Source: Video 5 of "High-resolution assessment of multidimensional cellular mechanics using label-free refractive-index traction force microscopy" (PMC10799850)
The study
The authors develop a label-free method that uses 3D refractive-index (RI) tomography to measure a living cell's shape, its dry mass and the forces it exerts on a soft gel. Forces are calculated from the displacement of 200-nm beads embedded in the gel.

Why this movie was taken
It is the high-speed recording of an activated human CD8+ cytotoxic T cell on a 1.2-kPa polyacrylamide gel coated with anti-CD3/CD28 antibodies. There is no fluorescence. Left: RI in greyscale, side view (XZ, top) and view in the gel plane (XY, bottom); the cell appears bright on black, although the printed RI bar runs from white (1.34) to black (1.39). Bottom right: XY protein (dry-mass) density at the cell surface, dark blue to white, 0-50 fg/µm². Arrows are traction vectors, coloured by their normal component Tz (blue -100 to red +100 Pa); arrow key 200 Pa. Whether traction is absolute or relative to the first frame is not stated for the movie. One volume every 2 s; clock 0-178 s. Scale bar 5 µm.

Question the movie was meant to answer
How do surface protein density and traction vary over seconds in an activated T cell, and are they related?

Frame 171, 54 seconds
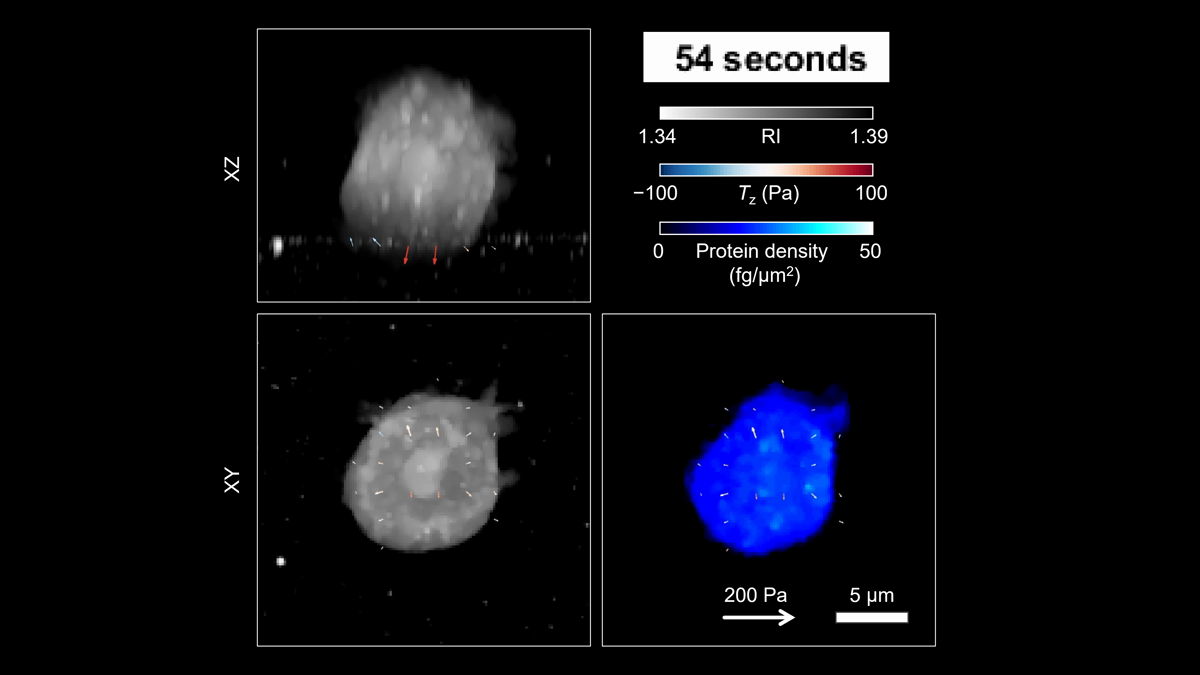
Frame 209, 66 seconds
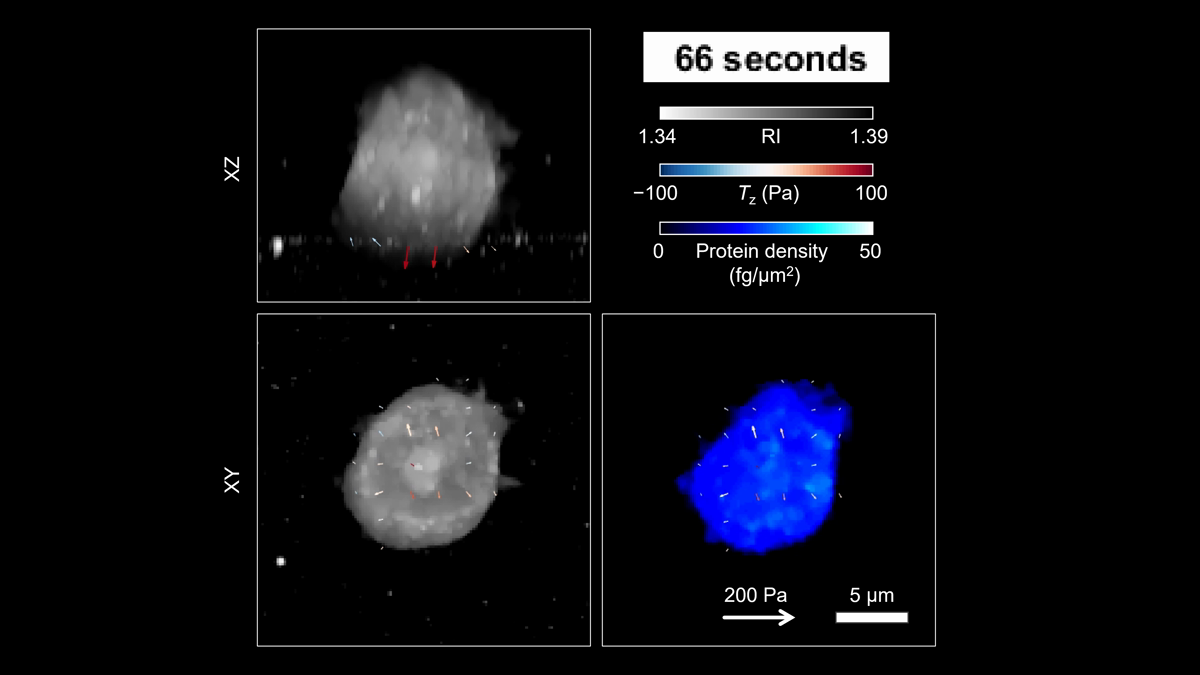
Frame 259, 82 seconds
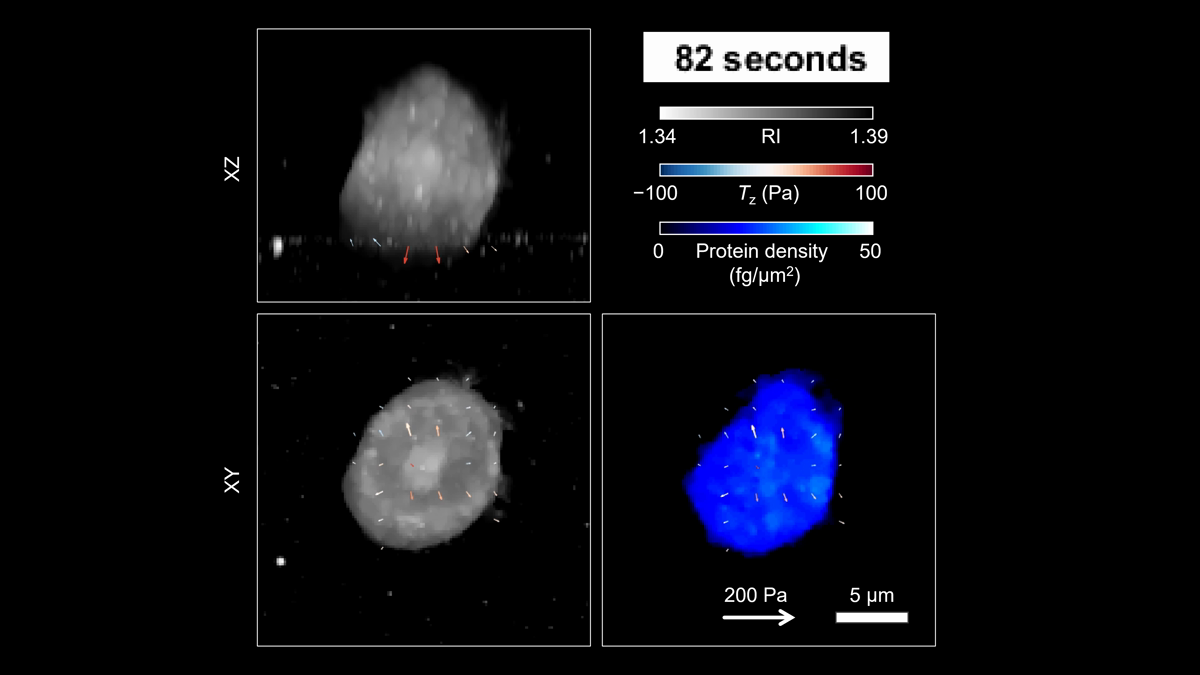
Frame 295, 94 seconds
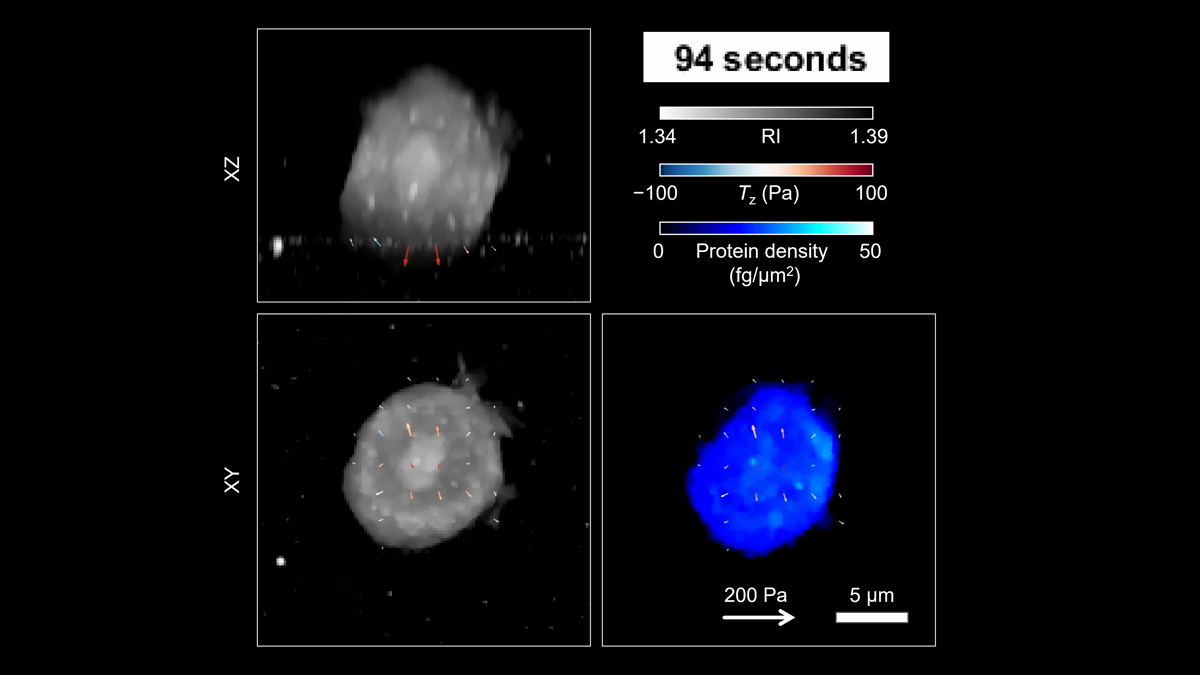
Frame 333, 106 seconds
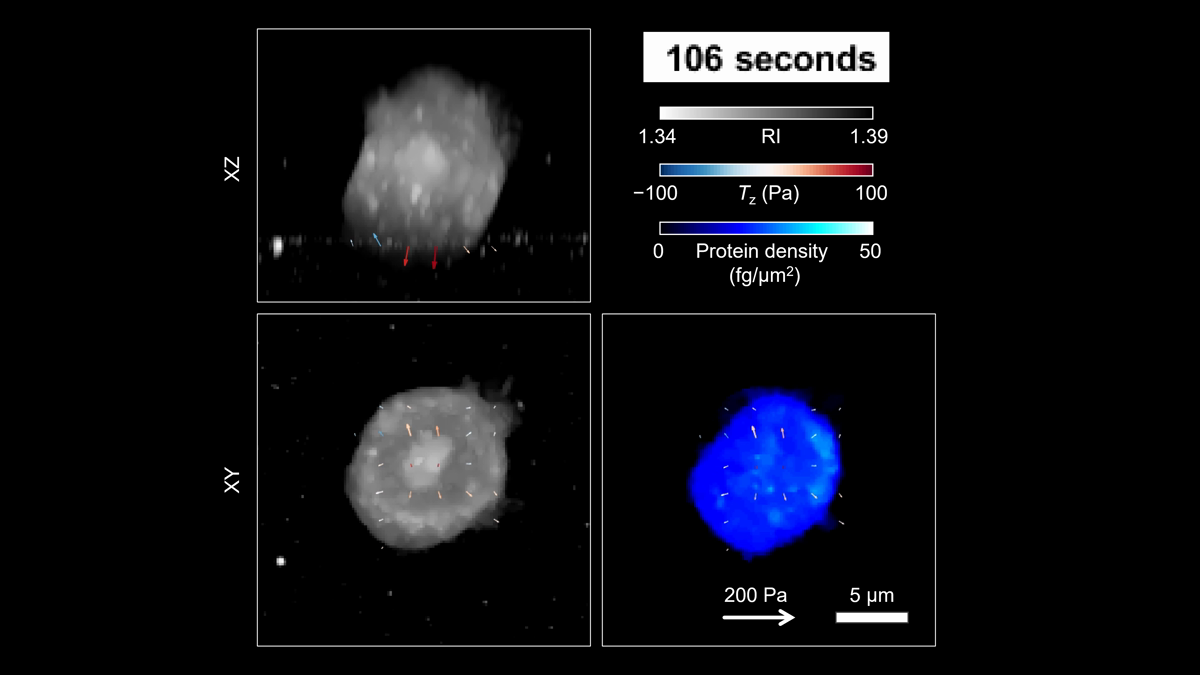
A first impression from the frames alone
Protein spots reappear at the same few sites instead of forming at random. Seen: the spot inboard of the rich flank is present around 50-60 s, again at 90-100 s, 132-158 s and 166-178 s, each time within about 1 µm of the same place. Near-central spots also return close to one position (about 90-94, 116, 126-128, 152 and 168-172 s). The sites near the opposite flank and the far end brighten repeatedly too. The notes follow these as separate spots. Inference: the contact may hold a few long-lived sites where folds, adhesions, actin-rich protrusions or organelles repeatedly approach the gel. A mundane alternative is serious: fixed high-index beads in the gel could enter the mapped layer whenever the local cell boundary shifts.

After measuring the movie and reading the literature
Protein spots under T cell reuse few places
In one activated T cell the bright spots of the "surface" protein map kept to a few places for three minutes, and the map appears to show a layer two to three micrometres above the gel's marker beads, where some of the spots line up with granules inside the cell.

The first reader proposed that protein spots on the gel-facing map return to a few places. In this one cell that is right. Maps taken 100-160 s apart still correlate at about 0.35, against 0.03-0.08 when rotated about the cell centre, and all three pairs of one-minute averages exceed the largest null. Of 91 new spots, 63% begin within 0.5 um of a spot that ended at least 10 s earlier, against 34% (maximum 44%) for random places at equal distance from the edge. "Reappear" is too strong for two sites: the inboard and far-end spots are nearly always present (87/90 and 89/90 volumes) and fluctuate.

Gel beads do not explain this: they jitter by less than 0.05 um while spots wander 0.2-0.4 um. Few spots touch arrows.

What the spots are is untested, because nothing is labelled. The side view narrows it. Spot positions match side-view structure best 2.2 um above the bead layer and not at bead level (r = 0.74), and the map outline fits the cell outline at that height. A test added for this revision repeats the height result in both cells of Video 4 (r = 0.75 and 0.81, controls at most 0.10), making 3 of 3 cells. The "surface" map thus appears to sample a layer 2-3 um above the beads. If the gel surface itself lies that high, the layer could still be the contact; the paper passages I read do not say.

The granule reading is only partly borne out. Of 17 long spot tracks, 7 follow a side-view structure better than both time-shifted and position-shifted controls, including the spot matching the paper's example condensate and the late inboard spot; 10 do not, among them the most constant site. Brightness followed the granule in only 2 of 5 episodes. Lytic granules are a plausible candidate, being high in RI and caged for up to minutes, and both activated cells in Supplementary Fig. 5 contain bright granules; lipid droplets or mitochondria fit equally.

The paper says condensates appeared stochastically and moved randomly, and suggests microvillar search. Motion is near random over seconds; placement over minutes is not. Fig. 5d covers 38-80 s only. Nearest known work is the group's own synapse tomography. New here are the reuse of places (one cell) and the layer height (three cells). Video 4's activated cell keeps its pattern for minutes and loses it by 600 s, but overlay and crop weaken that. Labelled granules and F-actin, with the mapped plane stated, would decide.

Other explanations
Long-lived surface sites (folds, adhesions, actin protrusions): about 0.3; best candidate for the far-end site and flank band, and more likely if the real gel surface lies 2-3 um above the beads. Not testable without a label. Gel and cell frames cannot be separated (cell-frame correlation is better at 10-80 s, gel-frame at 120-160 s).
Static tomography pattern: about 0.1. It does not explain spots that move with side-view structures (0.98); a fixed bias beneath the far-end site is possible.
Beads entering the layer: about 0.05. Spots wander 0.2-0.4 um against <=0.045 um for beads, and the map layer is 2-3 um above them.
Arrow overlay: about 0.05. Arrows masked, 4% of spots touch them; centre and inboard sites are near grid points.
Random appearance and movement (the paper): movement is near random over seconds (squared displacement 0.02 um2 at 2 s, 0.10 at 10 s, 0.35 at 50-60 s; few long tracks), but placement over minutes is not.

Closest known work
Nearest: PMC7817186 (opened), same group's RI tomography of CAR-T synapses. Same: surface protein density; lytic granules have higher RI than the synapse; protein density partly coincides with labelled clusters. Differs: I found no recurrence over time in the passages read, and the layer is defined by segmentation.
PMC4546685 (opened): lytic granules at the human CTL synapse are caged, with dwell times up to 239 s. Same: time scale and confinement. Differs: labelled TIRF, no RI.
PMC6599028 (opened): antigen-stabilised protrusive actin patches in B cells on gel. Differs: cell type, actin label.
PMC10036606 (not opened, abstract): small microvillar contacts.
Left as new: spots of this map reuse places over three minutes in one cell, against the paper's text, and the mapped layer lies 2-3 um above the beads in three cells. Nine searches found neither in print (23-25, 29, 30, 33-35, 39).

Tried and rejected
Bead, arrow-grid and chance explanations did not account for the pattern. Gel against cell frame: inconclusive. Correlation with the XY RI panel: weak (0.22 per volume, 0.32 for time means). Strength against granule height at single sites: no consistent relation. Outline matching in Video 4 was less clear than the spot match: activated width agreement peaks at r = 0.73 above the beads, with the right edge best nearer bead level; in the resting cell many heights match. A blanket claim that all recurring spots are granules was dropped: 10 of 17 long tracks fail at least one control.

